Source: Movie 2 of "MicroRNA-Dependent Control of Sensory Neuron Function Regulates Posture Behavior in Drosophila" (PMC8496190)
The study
The authors work with Drosophila larvae and ask which sensory neurons and which microRNA genes matter for self-righting, the innate body-rotating movement by which a larva placed upside-down returns to its normal position. They use behavioural tests, genetic manipulation, antibody staining and calcium imaging.

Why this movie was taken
It is part of a preliminary test of what kind of cue sets off self-righting. It shows one wild-type first-instar larva, about 30 min old, on a substrate with the gravitational field in the inverted orientation (wrong-side up). A companion movie shows a larva in the normal orientation. Single greyscale panel; no fluorescent marker is described, and the larva appears bright on a dark background. No clock, scale bar or orientation label is visible in the two frames supplied; frame interval and scale are not stated. Many frames in the file are repeats (about 414 distinct of 1722). The movie is identified from its caption and file number, as the frames do not show the orientation.

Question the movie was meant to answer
How does a larva behave on its substrate when the direction of gravity is inverted, and does this inversion alone set off self-righting?

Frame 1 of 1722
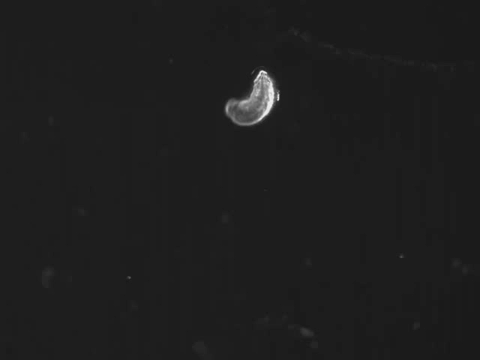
The system is a newly hatched Drosophila larva, a soft, segmented animal that moves by contracting body-wall muscles against its pressurised internal fluid. From other work, waves of contraction passing along the segments drive crawling, while stronger contraction on one side bends the body for turning. Motor circuits in the ventral nerve cord pattern these contractions, and sensory neurons in the body wall report touch and body shape. Self-righting uses the same muscles to twist and roll the body until the ventral surface meets the ground.

A larva laid on its back experiences two changes at once: gravity pulls from the wrong side, and its dorsal rather than ventral surface touches the substrate. Inverting the larva together with its substrate could separate these cues, if the belly stays in contact. The test is whether gravity alone makes it roll.

At the start, the larva is strongly curved, with one flank shortened and the other stretched around the outside of the bend. This fits one-sided muscle contraction, as in a turn, but a bend is also part of righting, so a single posture cannot distinguish them. The narrow end is probably the tail: fine lines converge on its sharp, squared tip, as tracheal trunks do at the posterior spiracles. The blunt, blurred end would then be the head, perhaps off the focal plane. Which surface touches the substrate cannot be told.

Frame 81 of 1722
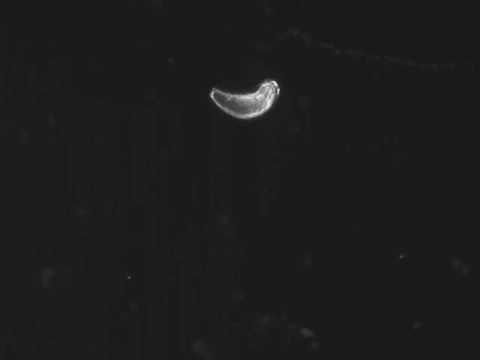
The larva is unbending and shifting toward its freer end, which looks more like a head sweep passing into crawling than a righting roll. That end first curls farther into the bend, then narrows, comes into sharper focus and reaches outward, while the opposite end stays almost in place. Only later does the opposite end draw in behind, leaving the body in a shallow arc. The reaching end is therefore probably the head, and the narrow end with the converging lines the tail.

Underneath, muscles on the shortened flank are probably relaxing while segmental contraction and fluid pressure push the front out, with the rear gripping the substrate before being pulled along. The tail's late release may also be the start of a crawling wave. The sharper focus may mean the head was lifted and then lowered.

No full rotation about the long axis is evident, but without dorsal or ventral landmarks a partial twist cannot be excluded. So far, inversion has not set off an obvious roll.

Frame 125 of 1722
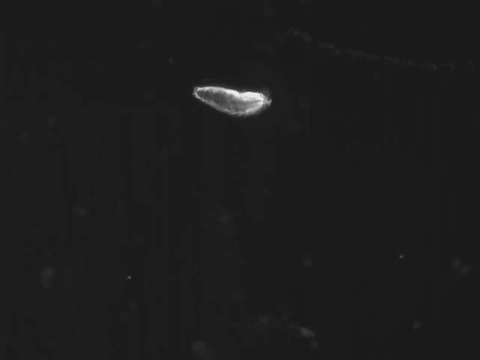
The larva takes what looks like a forward step, with its front advancing first and its rear following. The front end becomes blunt and thick, then narrows and reaches ahead while the opposite end stays nearly fixed. Once the front has extended, the rear shifts inward and swings into line, largely removing the remaining bend. A small forked projection now shows at the rear; it could be the posterior spiracles, which would support the earlier head assignment, but it is not resolved well enough to be sure.

Front segments probably shortened and then lengthened as their muscles relaxed and internal fluid pushed them out, while the rear gripped. In other recordings of larval crawling, the tail's release and advance begins a contraction wave that runs headward; the last movement here may be such a start.

The rear's swing could include some twist, but the body shows no clear roll. Inversion still appears compatible with ordinary crawling.

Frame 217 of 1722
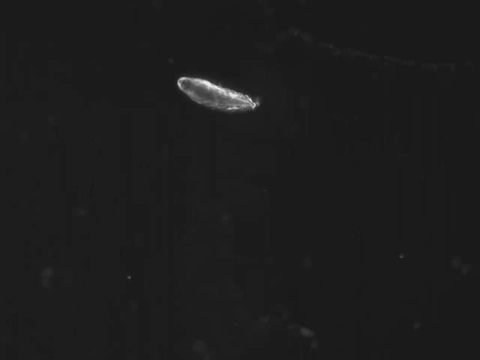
The larva completes about one crawling step toward its presumed head end and probably starts the next. The front reaches out first while the rear barely moves, so the body becomes longest and thinnest midway. The rear then draws in behind it, shortening and straightening the animal, while the front nearly holds its place and ends blunt. The net advance is about a fifth of a body length.

This order fits the headward contraction wave suggested earlier: the front's advance would end one wave, and the tail's later pull would begin another. Segment muscles probably shorten in turn while internal fluid pushes relaxed segments outward.

The forked projection persists at the trailing end, strengthening its reading as the posterior spiracles. Lines converging on it may be the tracheal trunks, but in a translucent larva they do not reveal which side faces the substrate.

The body again shows no clear roll. Its repeated forward progress suggests that purchase on the substrate is adequate and that, so far, crawling has not given way to righting.

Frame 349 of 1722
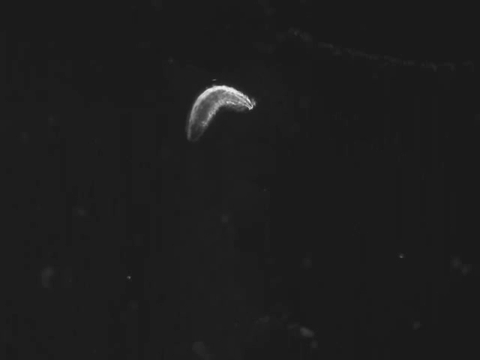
The larva first completes the crawling step begun earlier, then breaks off its run and turns, throwing its front end sharply to one side while its rear stays anchored. The front pushes ahead by about a sixth of a body length, bends slightly toward one flank, and the larva holds that long, slender posture without taking another step. Its tip then blurs and draws back, perhaps as the head lifts, before the front curls hard to the opposite flank. That swing is quick; afterwards the front lengthens more slowly in the new direction, roughly a right angle from the old heading.

Muscles of the anterior segments on the inner flank probably contracted together, then partly relaxed as internal fluid pushed the front outward. Muscle imaging in other larvae shows that head sweeps are driven by asymmetric contraction of anterior segments (PMC3156121), and such sweeps let larvae choose a new direction.

The rear and its forked projection barely move or change orientation, which argues against a whole-body roll, though some anterior twist could be hidden. Inversion still looks compatible with ordinary exploration, with no rear advance yet along the new heading.

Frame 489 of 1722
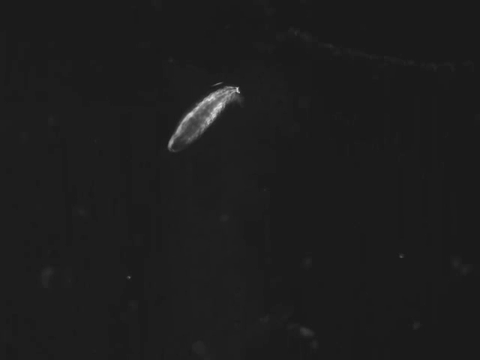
The larva now commits to its new heading: the rear follows the turned front, completing the turn with a crawling step. At first the rear holds its place while the bend slowly opens and the front swings partly back toward the old heading. The forked rear then lets go and is pulled quickly inward, leaving the body short, broad and almost straight. Only after that does the front push ahead, by roughly a seventh of a body length, as the animal becomes longer and slimmer.

This rear-first, front-last order within one step is the clearest support so far for the headward contraction wave. Muscles on the inner flank probably relaxed gradually, then contraction beginning at the tail travelled forward.

As the body straightens, both flanks become similarly bright. This fits release of the bend, though a slight twist could contribute. No full roll is visible, so turning has again led to crawling rather than righting.

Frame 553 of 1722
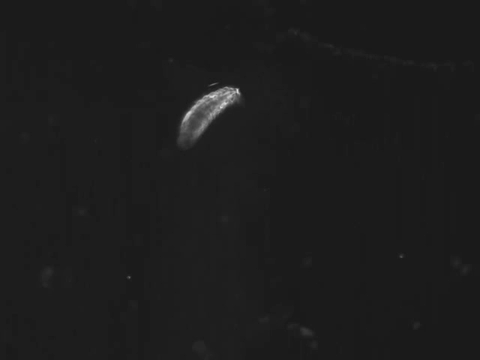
The larva pauses its crawl, then starts another head sweep instead of following the last step with a second one. For most of the interval its rear stays planted and its front makes only a small reach and withdrawal, so no new step develops. Then, in the last part, the front pulls back and bends quickly toward one flank, leaving the body shorter and curved.

Muscles on the inner flank of the front half probably contract together while the opposite flank is stretched. The front tip also loses focus, as in the earlier sweep, so the head has probably left the focal plane, perhaps by lifting off the substrate; tilting would account for some of the apparent shortening.

The forked rear keeps its place and orientation, which argues against a whole-body roll. However, righting can also begin with an anterior bend and twist, and a twist hidden in the blurred front cannot be excluded. Pausing to sample with the head remains the simpler reading.

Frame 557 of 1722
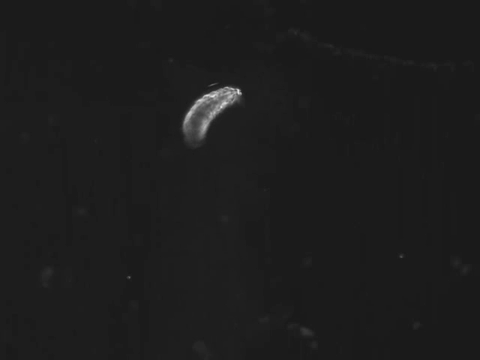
The larva carries the head sweep further: within a few frames its front half curls more tightly toward the same flank, while its rear stays essentially anchored. The front end travels sideways by roughly a tenth of a body length without reaching ahead, so this is bending rather than a crawling step.

Muscles on the inner flank of the anterior and middle segments are probably still shortening together, with the outer flank stretching around the curve. The inner edge near the front brightens, which could come from body wall bunching up there or from a slight tilt toward the light.

The front tip remains dim and out of focus, so the head is probably still off the focal plane. The forked rear keeps nearly the same place and orientation, so the twist has not spread to the whole body, if there is one at all. A sampling sweep still explains this more simply than the start of righting; whether the larva next extends, swings back or rolls will be the better test.

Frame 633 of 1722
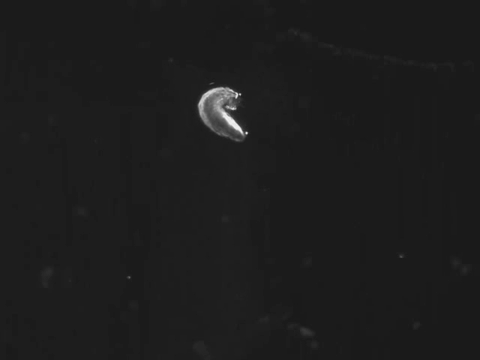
The larva turns its head sweep into a sharp turn: it folds almost double, then reaches out along a new heading, the outcome expected of a sampling sweep rather than a roll. The fold is fast, bringing the head close to the tail. The larva briefly holds this C-shape, then its front lengthens more slowly and swings away from the rear, ending well over a right angle from the rear's axis.

Muscles along the inner flank probably shorten together over many segments, then relax from the front, letting internal fluid push the head out while the middle stays bent. The front tip regains focus as it folds, so the head has probably come back down toward the substrate.

The rear stays planted with its narrow tip facing the same way, which argues against a whole-body roll. Bright points inside the fold and just beyond both ends change shape as the body moves; they are probably glints rather than spiracles or other body landmarks. The bright band along the extending front could reflect a local twist or simply the angle to the light. The rear has not yet followed.

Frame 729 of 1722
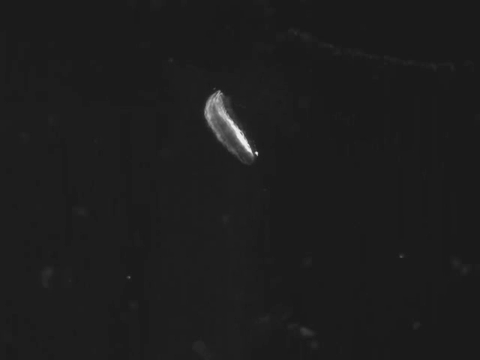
The larva completes its turn by bringing the rear around behind the redirected front, then takes a crawling step along the new heading. At first it stays folded, with the front reaching only slightly farther. The rear then quickly lets go and swings inward, leaving the body short and broad in a shallow arc while the front holds its place. Only after that does the front push ahead, by about a sixth of a body length, as the animal lengthens and straightens.

This repeats the tail-first, head-last order of the earlier turn, so contraction probably again starts at the tail and travels headward while the inner-flank muscles relax. In larvae with labelled muscles, peristaltic waves likewise bring the rear into line after a head sweep (PMC3156121).

The bright band stays on the same flank even after straightening, so bunching inside the bend cannot fully explain it. It was on the other flank before this turn and has kept facing the same way in the surroundings, so angle to the light is likelier, and it says little about roll. The lines converging on the rear reappear once it unfolds, with no full roll evident. Even this near-double fold led to crawling, not righting.

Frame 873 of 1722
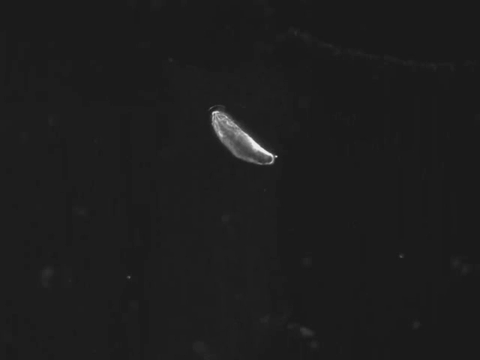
The larva takes one more full crawling step, then makes another, shallower turn. First the rear lets go and swings into line behind the front, leaving the body broad; a thick region then moves toward the head, which pushes ahead by roughly a sixth of a body length. After a short hold, the front swings quickly toward the brighter flank while the rear stays planted. The bend then partly opens as the front reaches a little farther along the new heading. Last, the rear draws in again by roughly a sixth of a body length while the head holds its place, leaving the body short and broad.

The first sequence fits a complete headward contraction wave. For the sweep, inner-flank muscles probably contract together and then relax. The rear's last pull probably starts another wave, whose advance at the front has not yet followed. The head outline sharpens after the swing, so it has probably come down into the focal plane.

A bright point beside the head splits, vanishes and reappears at the tip, so it is probably a glint. The lines converging on the rear keep a similar arrangement, which is better evidence against a full roll. Sampling and crawling still prevail over righting.

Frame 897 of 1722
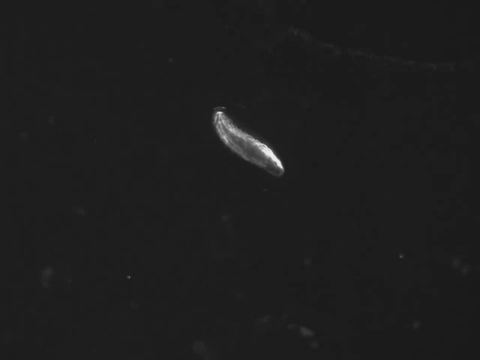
The larva finishes the step that its rear began: a headward contraction wave runs out at the front, and the head then pushes ahead. While the rear stays planted, a bulge on the brighter flank shifts from mid-body toward the head, and the segments behind it slim down. The head tip holds its place until the bulge reaches it, becomes blunt, then moves out quickly by nearly a fifth of a body length, leaving the animal longer and narrower.

This moving bulge is the most direct sign yet of the headward wave. Each segment probably shortens and thickens as its muscles contract, then relaxes while internal fluid helps extend the front.

The head swings away from the brighter flank as it extends, partly undoing the last turn. Its tip dims and blurs, so it has probably left the focal plane.

Fine ridges appear along the brighter flank, perhaps segmental folds, though a slight twist is possible. The lines at the rear keep a similar arrangement, so no full roll is evident; inversion still accompanies ordinary crawling.

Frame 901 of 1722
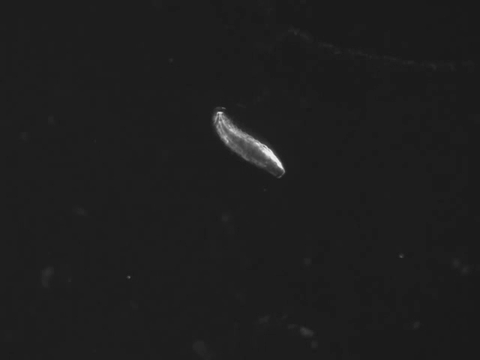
The larva ends its forward reach almost in place, and the head probably settles back toward the substrate. The front tip, dim and rounded before, now has a sharp, squared-off rim, yet it gains only a few hundredths of a body length. The change is therefore mainly one of height or shape at the tip. The head may have come down into the focal plane, or the foremost segments may have drawn in slightly and blunted the tip; the frames cannot separate these. In other work, crawling larvae plant the mouth hooks at the end of a step, but the hooks are not resolved here.

The rest of the body barely changes: the rear stays anchored and its converging lines keep their arrangement. No new contraction wave has begun, and nothing suggests a twist or roll. This looks like the brief settling between one step and whatever follows.

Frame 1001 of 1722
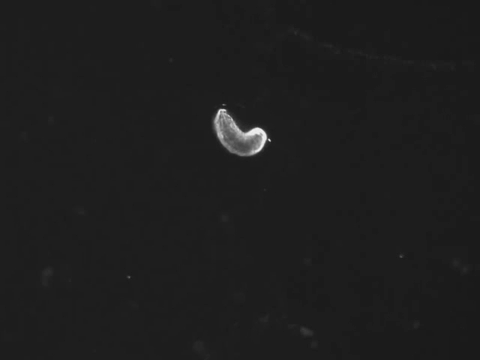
The larva pauses, then makes another head sweep instead of a second step. For about three quarters of the interval its rear stays planted and its front tip only reaches and withdraws slightly, so no contraction wave develops. The front then draws back and bends toward the brighter flank, and quickly curls into a tight hook, carrying the head by roughly half a body length.

Muscles on the inner flank of the front and middle segments probably contract together, while the outer flank stretches around the curve. The body also becomes short and broad, so some shortening on both sides probably accompanies the bend, as internal fluid keeps its volume and widens the segments.

The rear holds its place, and its converging lines, though fainter, keep a similar arrangement, so the whole body has not rolled. A twist in the curled front remains possible. Earlier folds like this opened into a new heading, so sampling is still the simpler reading, pending the next movement.

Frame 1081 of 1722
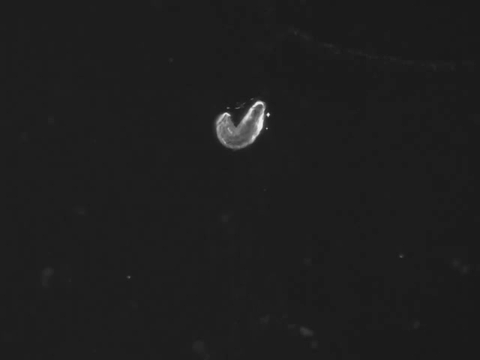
The larva carries its head sweep into another near-complete fold, then reaches out along a new heading, the outcome that earlier favoured sampling over righting. The fold tightens quickly until head and tail lie side by side. After a brief hold, the front lengthens, narrows and swings away from the tail, slowing near the end. It now points well over a right angle from the rear's axis, leaving a V-shaped body.

Inner-flank muscles probably shorten together over most segments. The front ones then relax, letting internal fluid extend the head while the middle stays bent and the rear anchors the reach.

Brightness near the front shifts from the inner to the outer edge as the head reorients. The bright flank is therefore probably set by angle to the light and is a poor marker of body side, although a local twist could contribute. A short bright streak inside the bend may be a cuticle fold or a trachea. The rear tip tilts slightly inward but stays put, so no full roll is evident, and the rear has not yet followed.

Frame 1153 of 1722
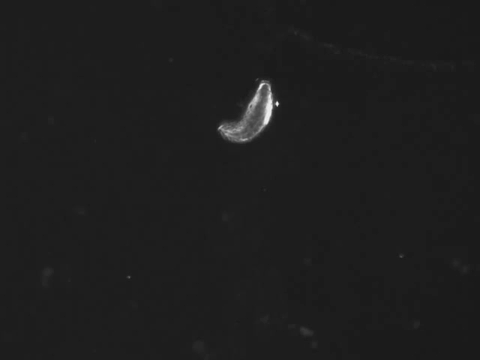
The larva completes this turn as it did the earlier ones: the rear follows the redirected head, and a crawling step comes next. After a slight further outward swing of the front, the planted rear lets go and swings quickly out of the fold, opening the V into a short, broad, shallow arc while the head almost holds its place. The widest region then lies toward the front, which becomes blunt before extending by roughly a fifth of a body length and narrowing.

This order fits release of the inner-flank muscles along with a contraction wave that starts at the tail and runs headward, internal fluid then helping to push out the head. As it extends, the front veers back toward the inner flank of the former fold, so the body curves again, mildly.

Lines converging on the rear become clearer once it unfolds. A changed viewing angle is enough to explain this, though a brief twist during the swing cannot be excluded. No full roll is evident, so another deep fold has given way to crawling.

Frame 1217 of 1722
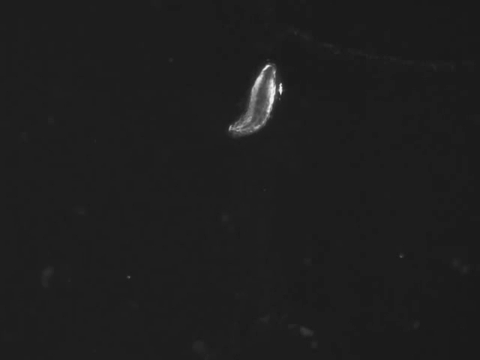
The larva crawls on along its new heading without folding or sweeping again, gaining about a fifth of a body length at the head. The rear first draws in a little, then swings outward so that the bend opens, while the front turns blunt, narrows and reaches only slightly. The rear next edges forward as the front thickens again. In the last part, the head pushes out quickly, leaving the front slender.

The front's shift from broad to narrow fits the end of a headward contraction wave, with relaxing segments pushed out by internal fluid. Regular bumps sharpen along the outer flank, probably segmental folds, though a slight tilt could also expose them.

A thin arc travels just ahead of the head and may be the edge of a liquid film around the larva. If so, surface tension could help hold it to the inverted substrate. The converging lines at the rear persist and no full roll is evident, so crawling still prevails.

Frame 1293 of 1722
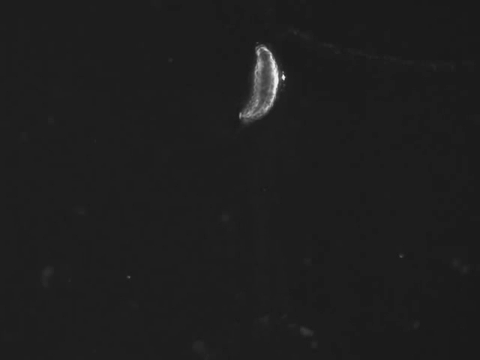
The larva keeps crawling, completing about one more step and curving gently to one side rather than making a sharp sweep. The rear first draws in and swings behind the body, opening the bend while the head gains little. After a short hold with the body nearly straight, the thickest region moves toward the head, which turns blunt and then pushes out quickly. The rear keeps sliding forward as this happens. Overall the head gains over a fifth of a body length and the rear about a sixth.

This is again the tail-first order of a headward contraction wave: the head's main advance comes only after the bulge reaches it, not together with the tail's first pull. The rear's later slide may be the start of the next step or incomplete grip. As the head advances it veers toward the dimmer flank, whose muscles probably contract slightly more, leaving a shallow C-shape.

Regular bumps, probably segmental folds, now show along both flanks, which makes a one-sided tilt less likely as their cause. The rear's lines still converge and no full roll is evident, so inversion still accompanies crawling.

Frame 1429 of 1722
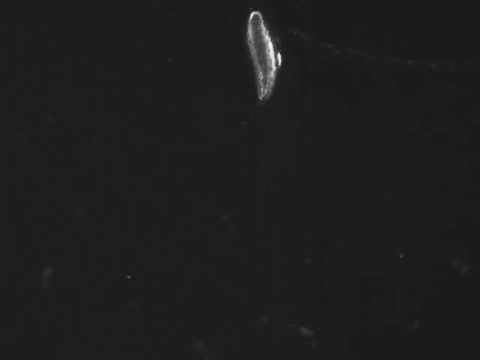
The larva crawls steadily, completing about two steps in a row without a head sweep between them. In each, the rear draws in and the front thickens into a blunt end while the head nearly holds its place. The head then pushes out by roughly a seventh of a body length. The longest reach comes last, leaving the animal slender and almost straight.

This repeated rear-first, front-last cycle fits successive headward contraction waves, with internal fluid extending the front as its muscles relax. The rear also swings gradually into line behind the head, so the uneven tension between flanks has probably eased.

Bright points just outside the brighter flank travel with the larva and merge. They may be reflections from the edge of a liquid film, but similar points accompany the larva in the normal-orientation companion movie, so they do not show that a film holds this one to the substrate.

The rear's converging lines keep their arrangement throughout, with no sign of a full roll. The sustained crawling weakens the case that inversion alone triggers righting.

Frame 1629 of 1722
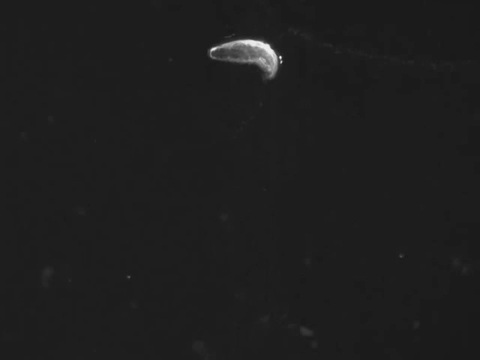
The larva ends its straight run with another deep head sweep and turns onto a new heading, the same sampling-and-turning sequence as before. Its rear first draws in slightly while the head holds its place, but no forward push follows. The front then folds quickly toward the dimmer flank until the body forms a tight C with the head near the tail. More slowly, it opens again and reaches out, slender, at roughly a right angle to the rear.

Inner-flank muscles probably shorten together along much of the body, then relax from the front so that internal fluid extends the head. The tip is indistinct during the fold and sharp-rimmed after the reach, so the head has probably returned to the focal plane.

The converging lines at the rear persist through the fold, arguing against a full roll. At the end the rear dims and shifts slightly inward, perhaps lifting as it begins to release, though a local twist is possible. It has not yet followed the head.

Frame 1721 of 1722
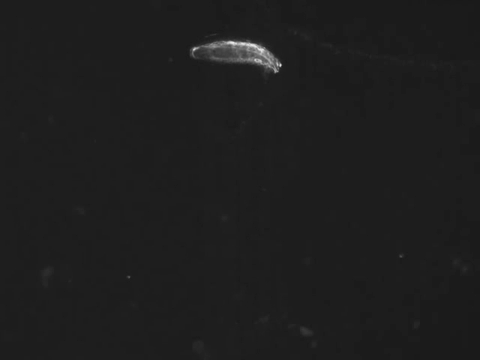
The larva completes its last turn as it did the earlier ones: the rear swings into line behind the redirected head, and a crawling step follows. The rear quickly leaves its hooked position and regains a sharp forked tip, supporting the earlier guess that it had lifted to release. The front then broadens and blunts while the head nearly holds its place. Next the head pushes out quickly by about a fifth of a body length, then almost stops.

Inner-flank muscles probably relax as a headward contraction wave passes, with internal fluid then extending the front. Folds along the outer flank sharpen mid-step, fitting segmental shortening, and the lines converging on the rear become clear again. A brief twist during the rear's swing cannot be excluded.

Across the intervals followed, every deep fold resolved into crawling, with no full roll evident. If the belly stayed on the substrate, which the frames cannot show, inverted gravity alone did not trigger righting in this larva.

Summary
The larva crawls and turns by contracting segmental body-wall muscles against its internal fluid. Times are frame numbers because the interval is not stated. By frame 125 the initially bent larva has nearly straightened and begun crawling. Its steps follow a tail-first, head-last order, and a bulge travelling headward at frames 873–897 is the best evidence for a peristaltic wave. Crawling alternates with head sweeps. The first produces a turn at 217–349, completed by a step at 489. Three deeper folds follow, at about 544–633, 973–1081 and 1513–1629, each ending with the head reaching out along a new heading; a shallower turn comes at about 805–841. After each deep fold the rear swings into line and a crawling step follows, by 729, 1153 and 1721. A longer run occupies about 1153–1429. One-sided muscle shortening probably makes each fold, which relaxes from the front. The presumed spiracles and converging lines, probably tracheae, remain at the rear, with no evident full roll.

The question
Partly answered. This larva, recorded as gravitationally inverted, behaves like an exploring one: it crawls, pauses, sweeps its head and turns. Runs at 1153–1429 and folds that resolve into crawling at 633–729, 1081–1153 and 1629–1721 show this best. The companion larva in normal orientation shows the same repertoire, including at least three deep bends, so the folds here need not be attempts at righting. I saw no complete righting roll, so inversion alone did not visibly trigger one. This would be consistent with a role for surface contact, but the movie does not test contact. In later work on third-instar larvae, dorsal contact at the front was needed for self-righting, and ventral contact at the front largely replaced it with crawling (PMC13600696). The frames do not reveal orientation or belly contact, and partial twists could be hidden during folds. One larva in each orientation cannot show that inversion has no effect.

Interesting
1. From frame 217 to 1721, all the major turns go to the same side, rotating the heading through about a full circle. The bend in the opening frames goes the other way, and the companion larva bends to both sides. This could reflect individual turning bias, a local cue or chance. I am confident of the direction but not of any bias. Repeated trials of one larva at varied starting angles, in both gravity orientations, would test it.

2. The first large turn and all three deep folds follow a hold of about 40–70 frames with the body near full length (about 241–283, 493–544, 901–973 and 1420–1490). The motor circuits may be switching from peristalsis to one-sided bending. A long hold also occurs without a new sweep (about 361–440), so this is tentative. Scoring many bouts and imaging calcium in motor neurons of the isolated nerve cord could show whether stalled waves precede bending.

3. A thin arc and bright points accompany the body (1217–1429), perhaps marking a liquid film. Similar bright points accompany the normally oriented companion larva, so they are not specific to inversion and may be simple reflections. Whether surface tension helps hold the inverted larva is therefore open. Side-view imaging, controlled humidity and substrate wetness, and force measurements would test this.

